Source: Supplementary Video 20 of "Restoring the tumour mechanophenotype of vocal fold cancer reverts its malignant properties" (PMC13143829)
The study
The authors compare cell lines from patients with early (T1) and advanced (T3) vocal fold cancer with non-cancerous HaCaT cells (immortalised human keratinocytes, called NC), and test how adhesion receptors and mechanical conditions affect their behaviour.

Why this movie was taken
It is one of a set of monolayer movies of NC, T1 and T3 cells treated with control IgG or with antibodies blocking the integrins α3, α6, α3 plus α6, or β1. This one shows NC cells on plastic coated with collagen I and fibronectin, in growth medium with the anti-α3 antibody P1B5 (10 µg/ml). Single panel, label-free greyscale transmitted light (probably phase contrast), no fluorescent marker. Incucyte S3, ×20, one image every 10 min for 24 h according to the caption; the printed clock runs from 0 h to 22 h 40 min. No scale bar. The matching control IgG movie is Supplementary Video 19.

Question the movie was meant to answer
How do the cells of a non-cancerous monolayer move, individually and together, over about a day with α3 integrin blocked, and does this change with time?

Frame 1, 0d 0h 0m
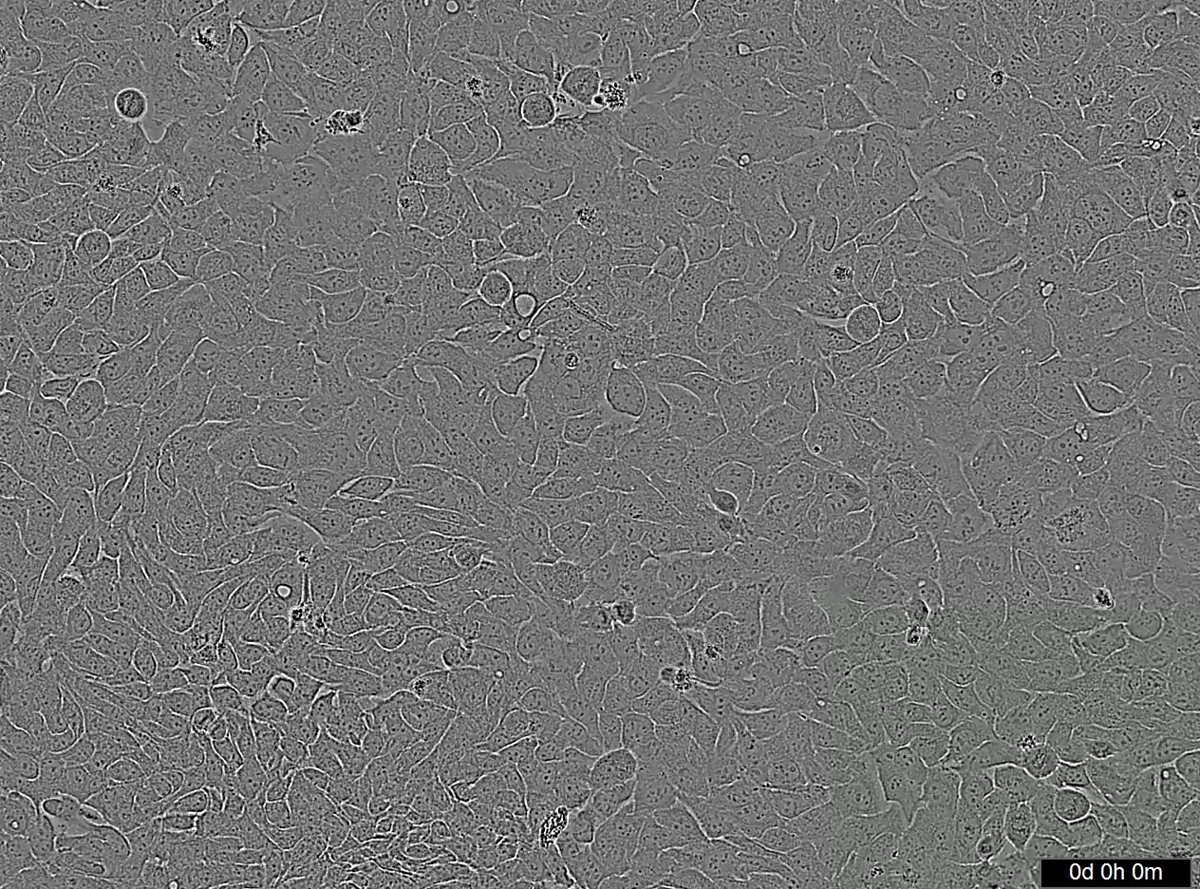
This is a sheet of HaCaT keratinocytes, epithelial cells that hold their neighbours through E-cadherin junctions and desmosomes and grip the matrix through integrins. α3β1 mainly binds laminin-332, which keratinocytes secrete themselves. The supplied collagen I and fibronectin are ligands for other integrins, chiefly α2β1 and α5β1, so blocking α3 with P1B5 should remove one attachment and signalling route without stripping the cells from the plate. α6β4 can also still hold laminin. In other keratinocyte studies, losing α3β1 has altered the speed and persistence of migration. The test here is whether cells still pull and steer together, or crawl more independently.

At the start the monolayer is essentially confluent: polygonal cells abut on all sides, their nuclei and dark nucleoli visible, with only a few small gaps. Packing is uneven. Some cells are broad and flat, while in the lower left many are narrow and aligned in swirling bands, which suggests local crowding or earlier collective flow, though one frame cannot show motion. The scattered round, bright-edged cells may be dividing or weakly attached, and the dark granular clumps are probably dying cells. Nothing suggests widespread detachment, but how long the antibody has been acting is not stated.

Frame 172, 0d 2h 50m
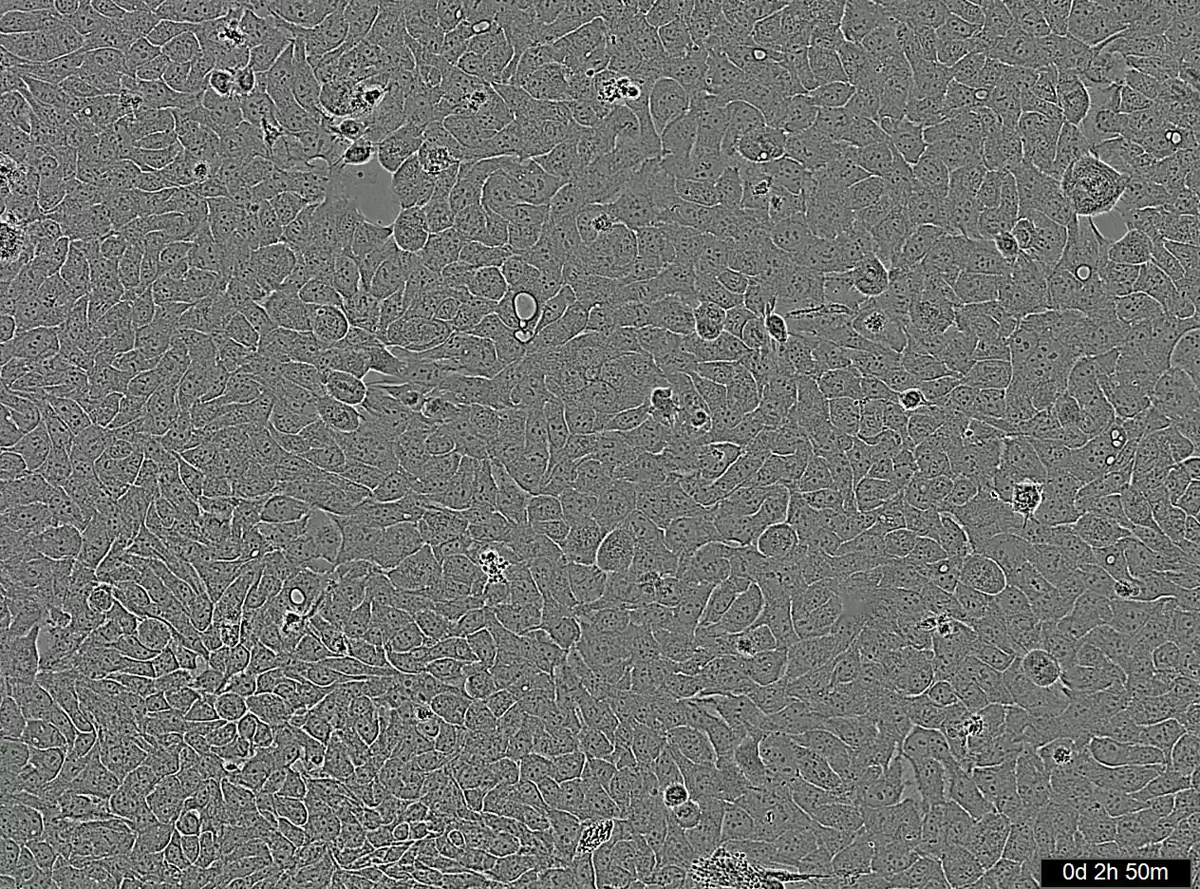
The keratinocytes stay joined as a sheet for these first three hours while dividing and reshaping their contacts. Several cells round up briefly and then lose that shape, and a few show paired dark chromosome plates, as in anaphase. This confirms that some of the round cells noted earlier are mitotic, so enough adhesion and signalling remain with α3 blocked to support division.

Near the upper left, a small gap opens where two neighbouring rounded cells have both split into dark daughters by 2 h 20 min; a third rounded cell beside the gap splits by 2 h 50 min. On the right, a very large cell has drawn in from 2 h 40 min and left bare substrate next to it, probably entering mitosis. Mitotic rounding can pull locally on junctions and matrix contacts, so these gaps alone do not show an effect of P1B5. A separate death occurs at the lower edge, where a cell has broken into a cluster of vesicles by 2 h 40 min.

The cells also drift slowly together: nearly every region moves to the right by very roughly half a cell width, some less and some more, while the up-and-down component differs from place to place. This is modest collective movement with local rearrangement inside it, and the lower left remains crowded.

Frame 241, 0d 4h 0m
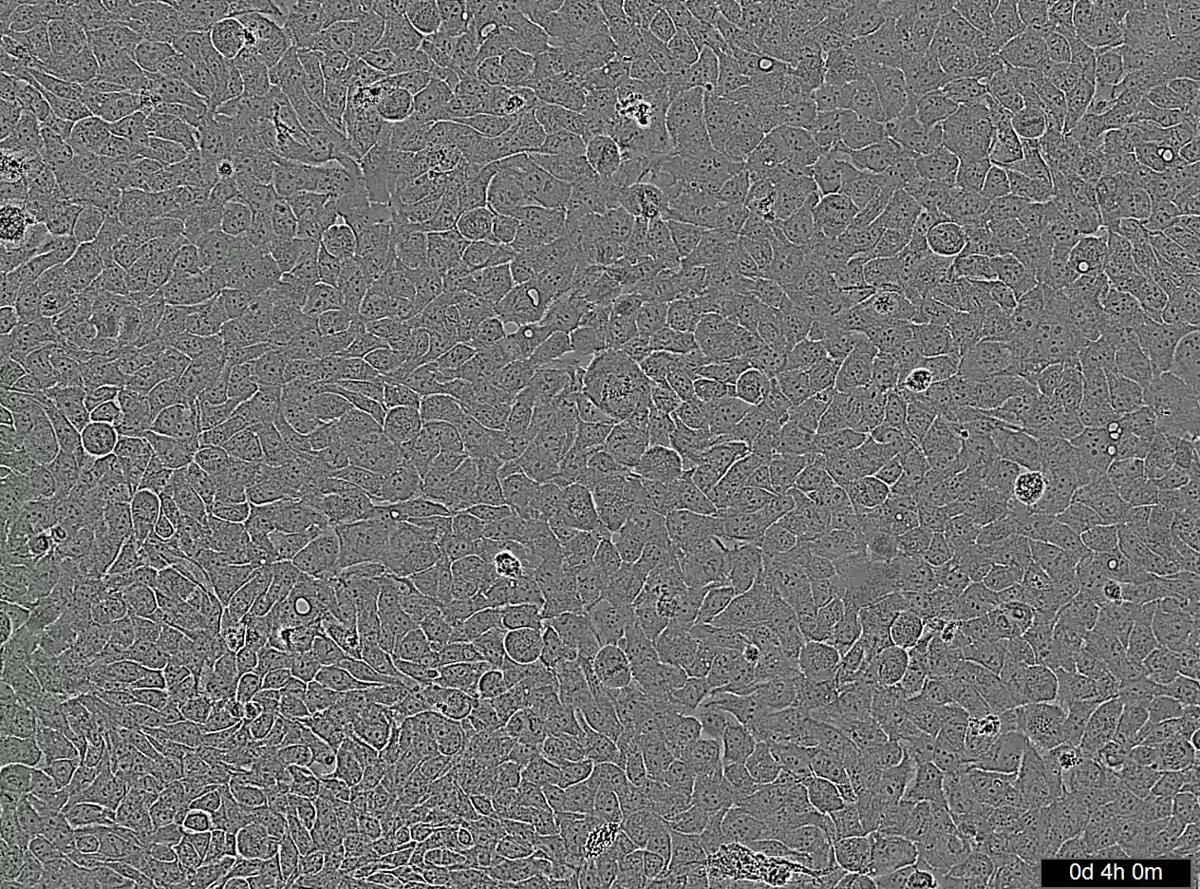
The sheet repairs its small openings while division continues. The upper-left gap persists at first, then narrows from about 3 h 20 min and is almost closed by 4 h as neighbouring cells spread into it, probably by lamellipodial crawling with tension across shared junctions. With α3 blocked, the keratinocytes can therefore still extend over matrix, plausibly through α2β1 and α5β1.

The very large cell on the right divides abnormally. It contracts at 3 h 30 min, is three dark, compact bodies by 3 h 40 min, and these spread back into the layer by 4 h as its gap closes. Three products point to a multipolar division, as expected of a cell with extra chromosome sets and centrosomes, although neither can be seen here. In other keratinocytes made tetraploid, loss of p53 function makes such divisions more common (PMC3208627). Elsewhere, rounded cells split into pairs that flatten within about 10 to 20 min, so daughters re-adhere quickly. Another very large cell near the centre rounds up by 3 h 10 min, bares substrate beside it from 3 h 20 min and is still rounded at 4 h, with dark, disordered material that is probably condensed chromosomes.

The shared rightward drift fades to a small fraction of a cell width, and no strong sheet-wide flow is evident. Motion here is mainly local rearrangement around divisions and gaps.

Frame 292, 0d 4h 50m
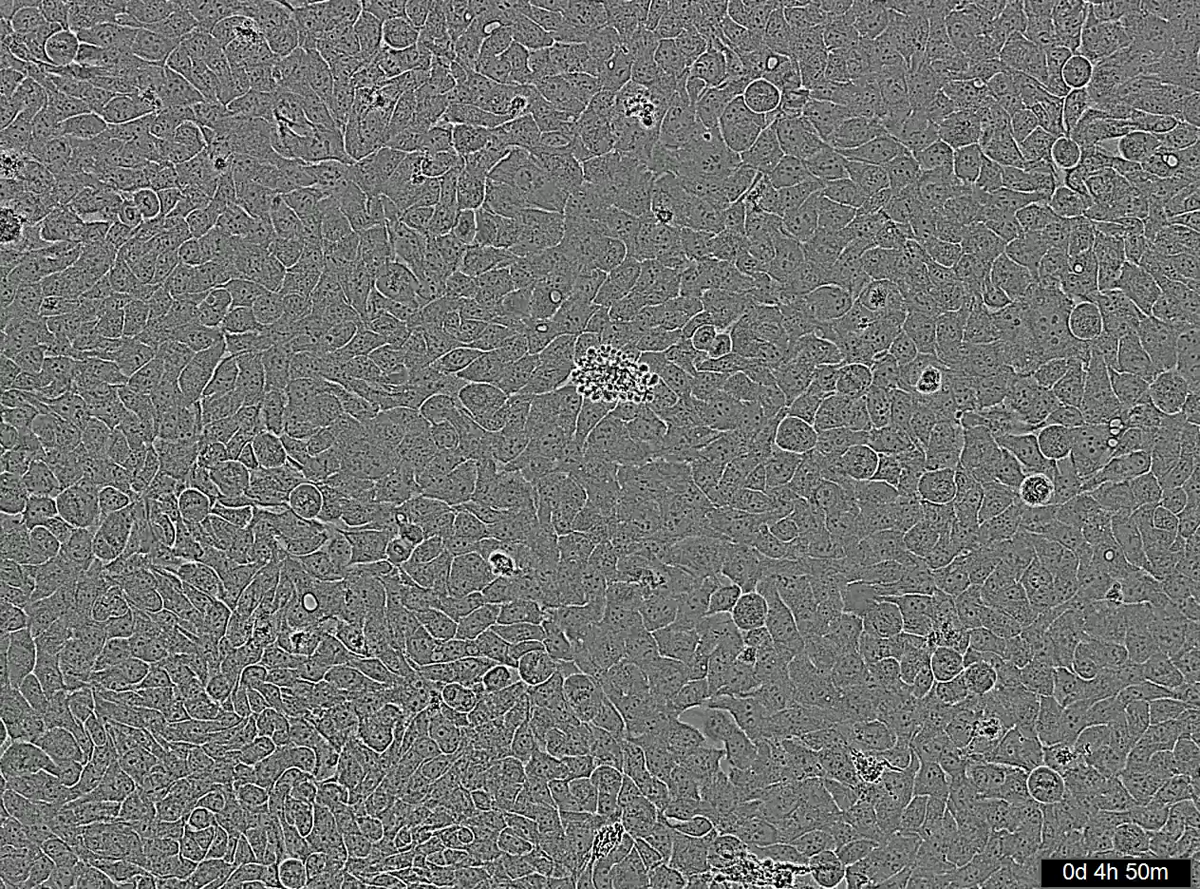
A very large keratinocyte near the centre dies, and the sheet stays closed around it. It is the broad cell that rounded up by 3 h 10 min. Still rounded at 4 h, with what look like disordered condensed chromosomes, it is covered in bright blebs by 4 h 10 min and then spreads into a wider cluster of vesicle-like fragments. Such abrupt blebbing suggests apoptosis, with caspase-activated actomyosin contraction tearing membrane from cortex. About an hour of rounding without anaphase fits death from a stalled mitosis, and its size suggests extra chromosome sets, though ploidy is a guess.

Neighbours remain packed against the cluster, with no lasting bare ring, and the opening that lay beside the rounded cell is covered. In other epithelia, neighbours extrude a dying cell by contracting and crawling beneath it; that may be happening here, but the view cannot show it. A second granular clump appears at lower right by 4 h 20 min.

Division continues elsewhere, and the upper-left gap has closed. A gap at lower centre persists and widens slightly, so repair is not uniform. Deaths alone cannot be attributed to P1B5, because similar dead-cell clusters appear in the matching IgG movie.

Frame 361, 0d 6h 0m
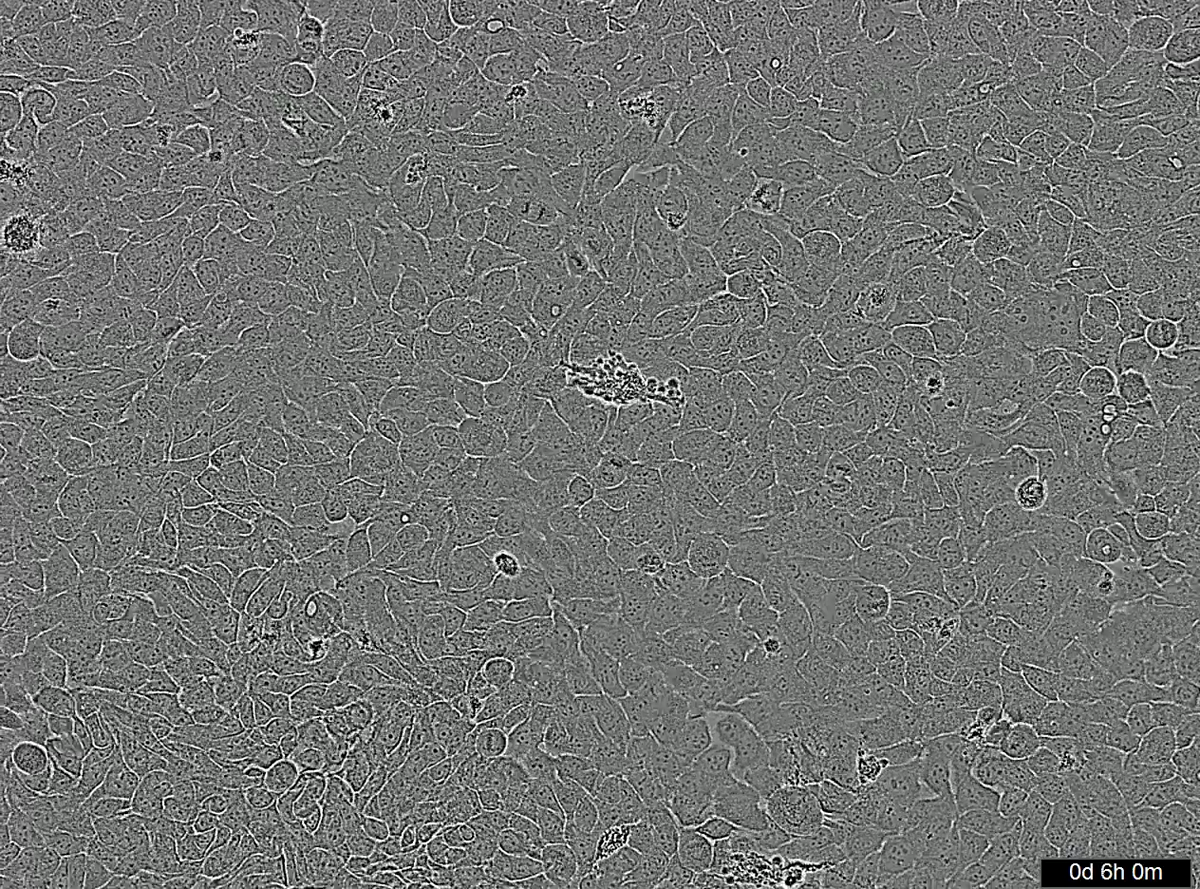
The keratinocytes now show a clear run of divisions, which the sheet absorbs without tearing. In a small neighbourhood left of centre, several adjacent cells are rounded at 4 h 50 min. Two carry metaphase plates by 5 h 10 min; one has split by 5 h 20 min and the other by 5 h 30 min. By 5 h 40 min the group has flattened back into the layer. With α3 blocked, mitotic rounding and daughter re-spreading therefore still run quickly, probably using the remaining integrins and retained cell–cell junctions. Their clustering may reflect related cell cycles or chance.

A small gap beside these cells opens wider during the divisions and narrows by 6 h, while another appears near a rounding cell at upper centre by 5 h 30 min. The lower-centre gap remains unsealed.

The central dead cell's fragments stretch into an elongated, flatter cluster, perhaps sheared by the moving neighbours. Other clumps shift only slightly, so there is still no evidence of coordinated flow across the sheet.

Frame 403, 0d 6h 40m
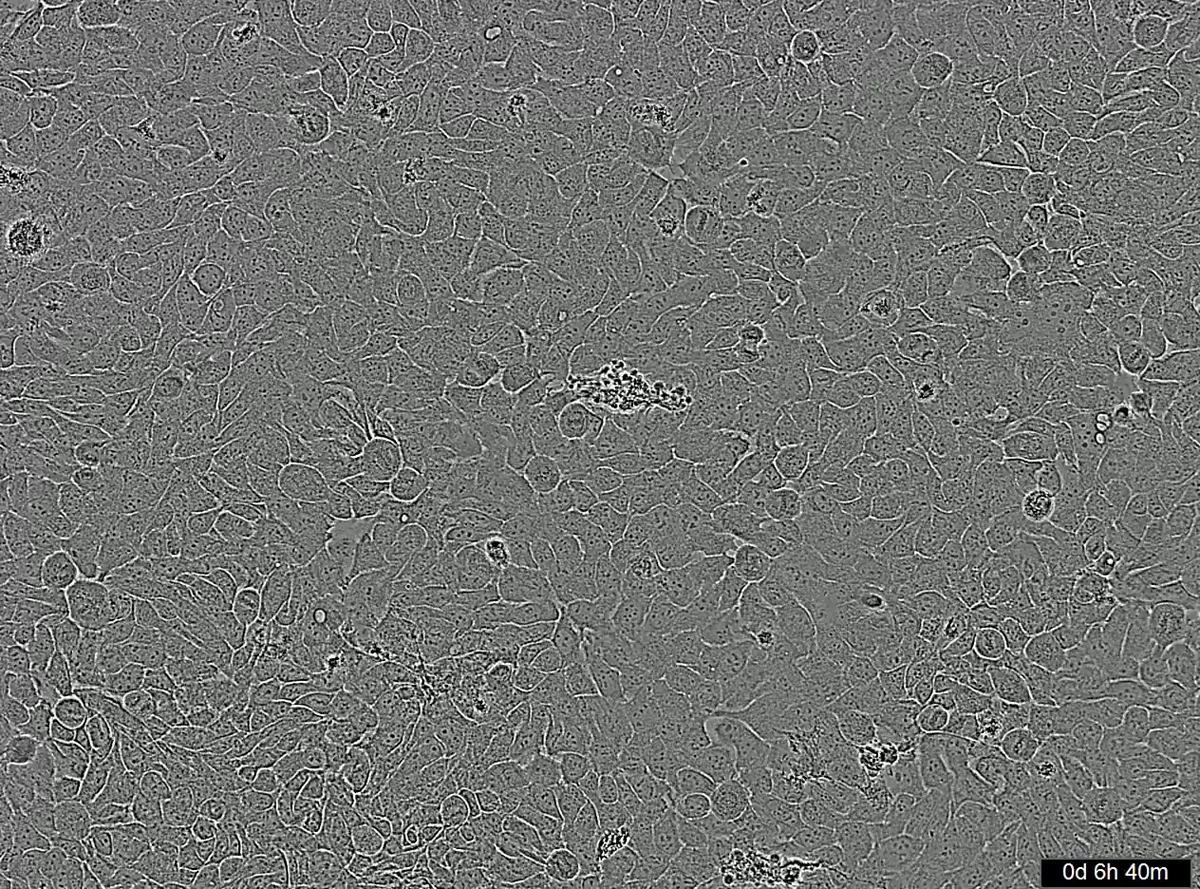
The keratinocytes keep the sheet connected while divisions and deaths continually disturb it, so small openings now form and close in several places. The very large rounded cell near the lower edge becomes two dark, compact bodies at 6 h 10 min, which flatten from 6 h 20 min and leave ordinary flat cells at the site by 6 h 40 min. This fits a division with re-spreading daughters. The large cell on the right earlier rejoined the layer in the same way, but as three bodies, so the largest cells do not all divide alike.

On the right, a cell rounds up beside a vacuolated neighbour and exposes substrate at 6 h 20 min; adjacent cells largely cover it by 6 h 40 min. Left of centre, rounding cells draw out fan-like neighbouring edges, probably held by persistent junctions, and a nearby gap widens.

The lower-centre gap shrinks but persists. Regions of the sheet shift by only about a tenth of a cell width or less, so there is no fast sheet-wide flow.

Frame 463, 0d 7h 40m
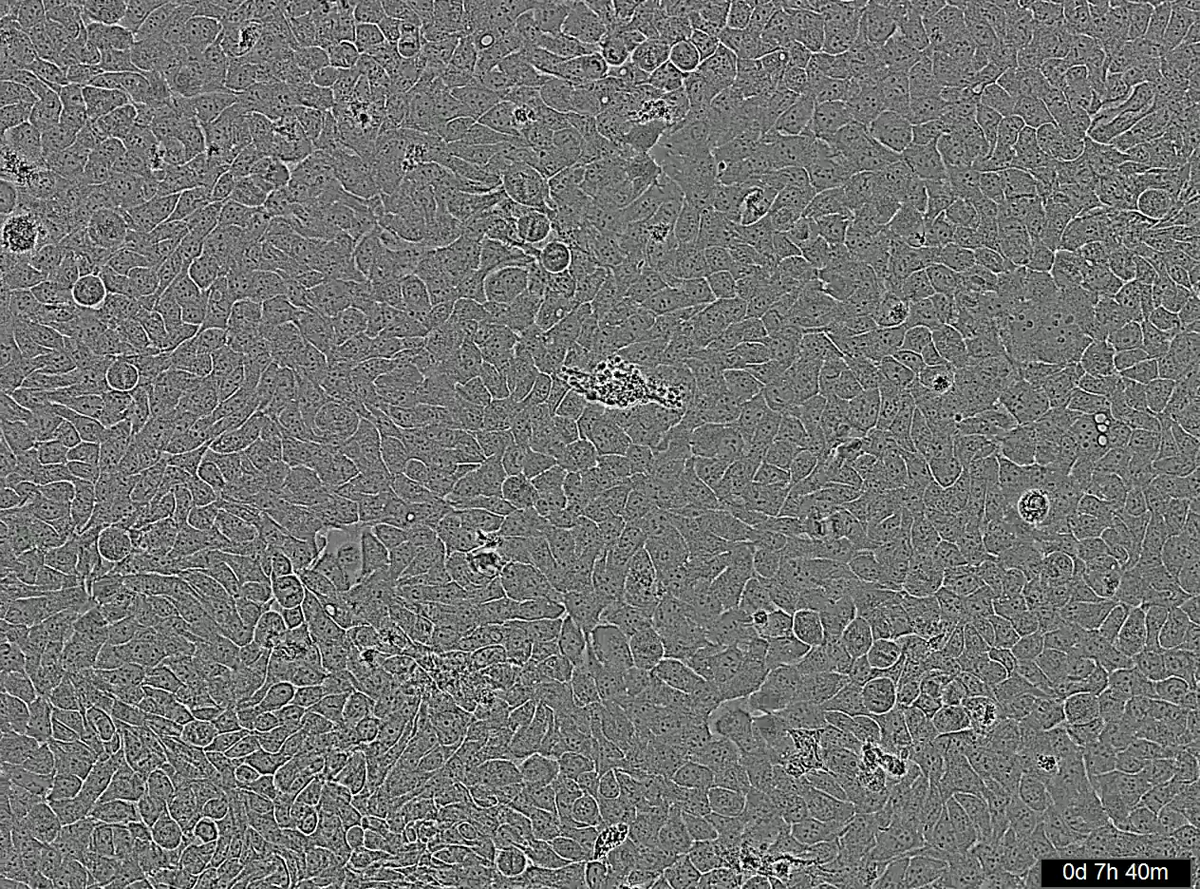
The keratinocytes repeat a cycle of rounding, brief exposure of substrate and resealing, now most clearly on the right. Beside the granular round body there, a cell rounds up by 6 h 50 min and its neighbours are drawn into strands and fans, as expected if junctions hold while the cell shrinks its footprint. It flattens from about 7 h 10 min and the gap is nearly closed by 7 h 40 min. Mitotic rounding fits, although I cannot resolve a division here. With α3 blocked, matrix grip and junctional tension evidently still suffice for repair within about an hour.

Division continues elsewhere: paired chromosome plates appear near the right edge at 7 h, at upper centre at 7 h 10 min, and right of centre at 7 h 40 min. New rounded cells cluster at upper centre and above the central fragments.

The gap left of centre widens, and those at upper and lower centre persist, so repair remains uneven. The large clumps barely move while neighbouring outlines change, so local rearrangement still dominates.

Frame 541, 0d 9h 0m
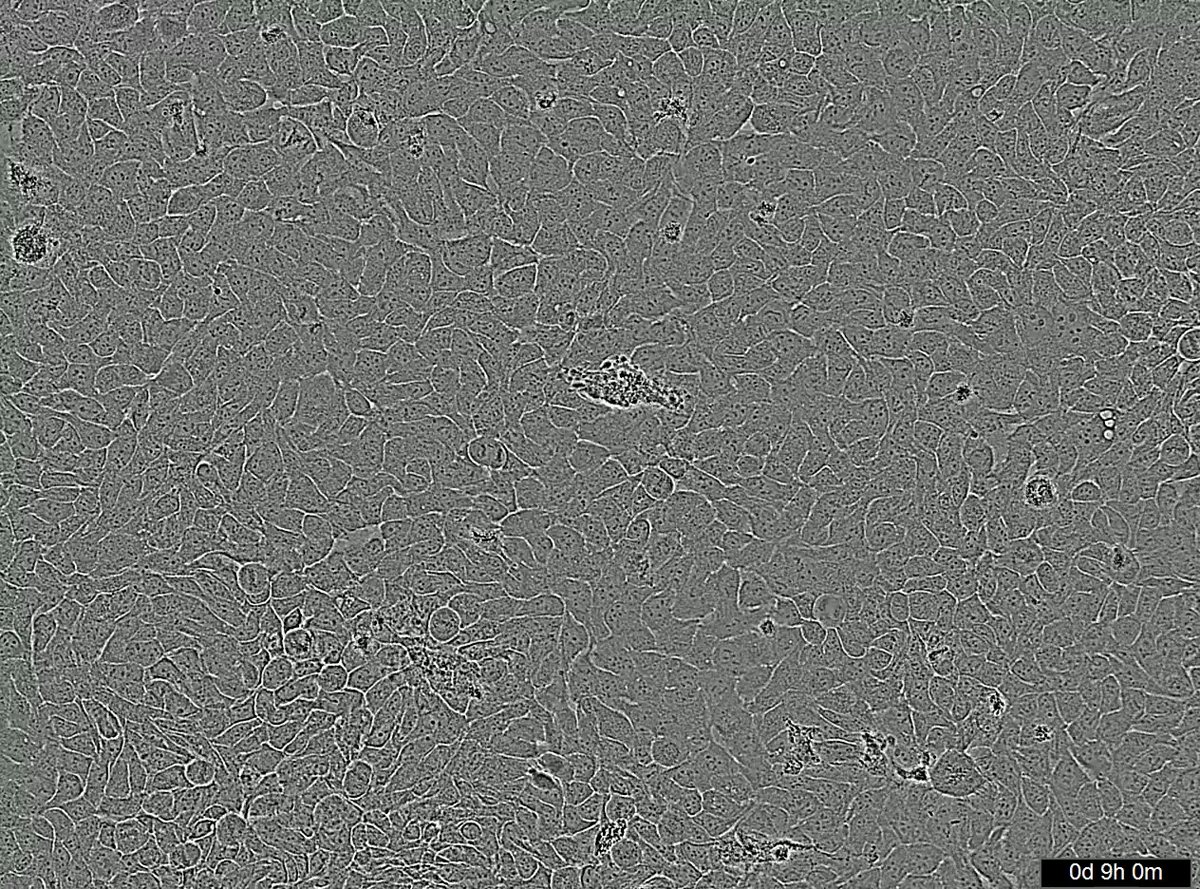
The keratinocyte sheet catches up on repair. The upper-centre gap closes by about 8 h. The one at lower centre, still evident at 8 h 40 min, is nearly covered by 9 h, while the one left of centre has shrunk but is still open. Spreading neighbours probably fill them, perhaps helped by daughters regaining area as they flatten. With α3 blocked, closure is therefore slow and uneven but not prevented.

The rounded groups at upper centre and above the central fragments mostly flatten by about 8 h, while others round up at lower centre. Near the left edge, a rounded cell becomes two dark, compact bodies at 8 h 20 min that flatten into the layer by about 8 h 40 min, as expected of new daughters. A very large cell newly rounds up at lower right by 9 h, beside dark debris.

Several clumps at upper centre and right drift up to roughly half a cell width while the central cluster stays put. That hints at modest regional movement, with neighbouring areas moving differently, rather than sheet-wide flow.

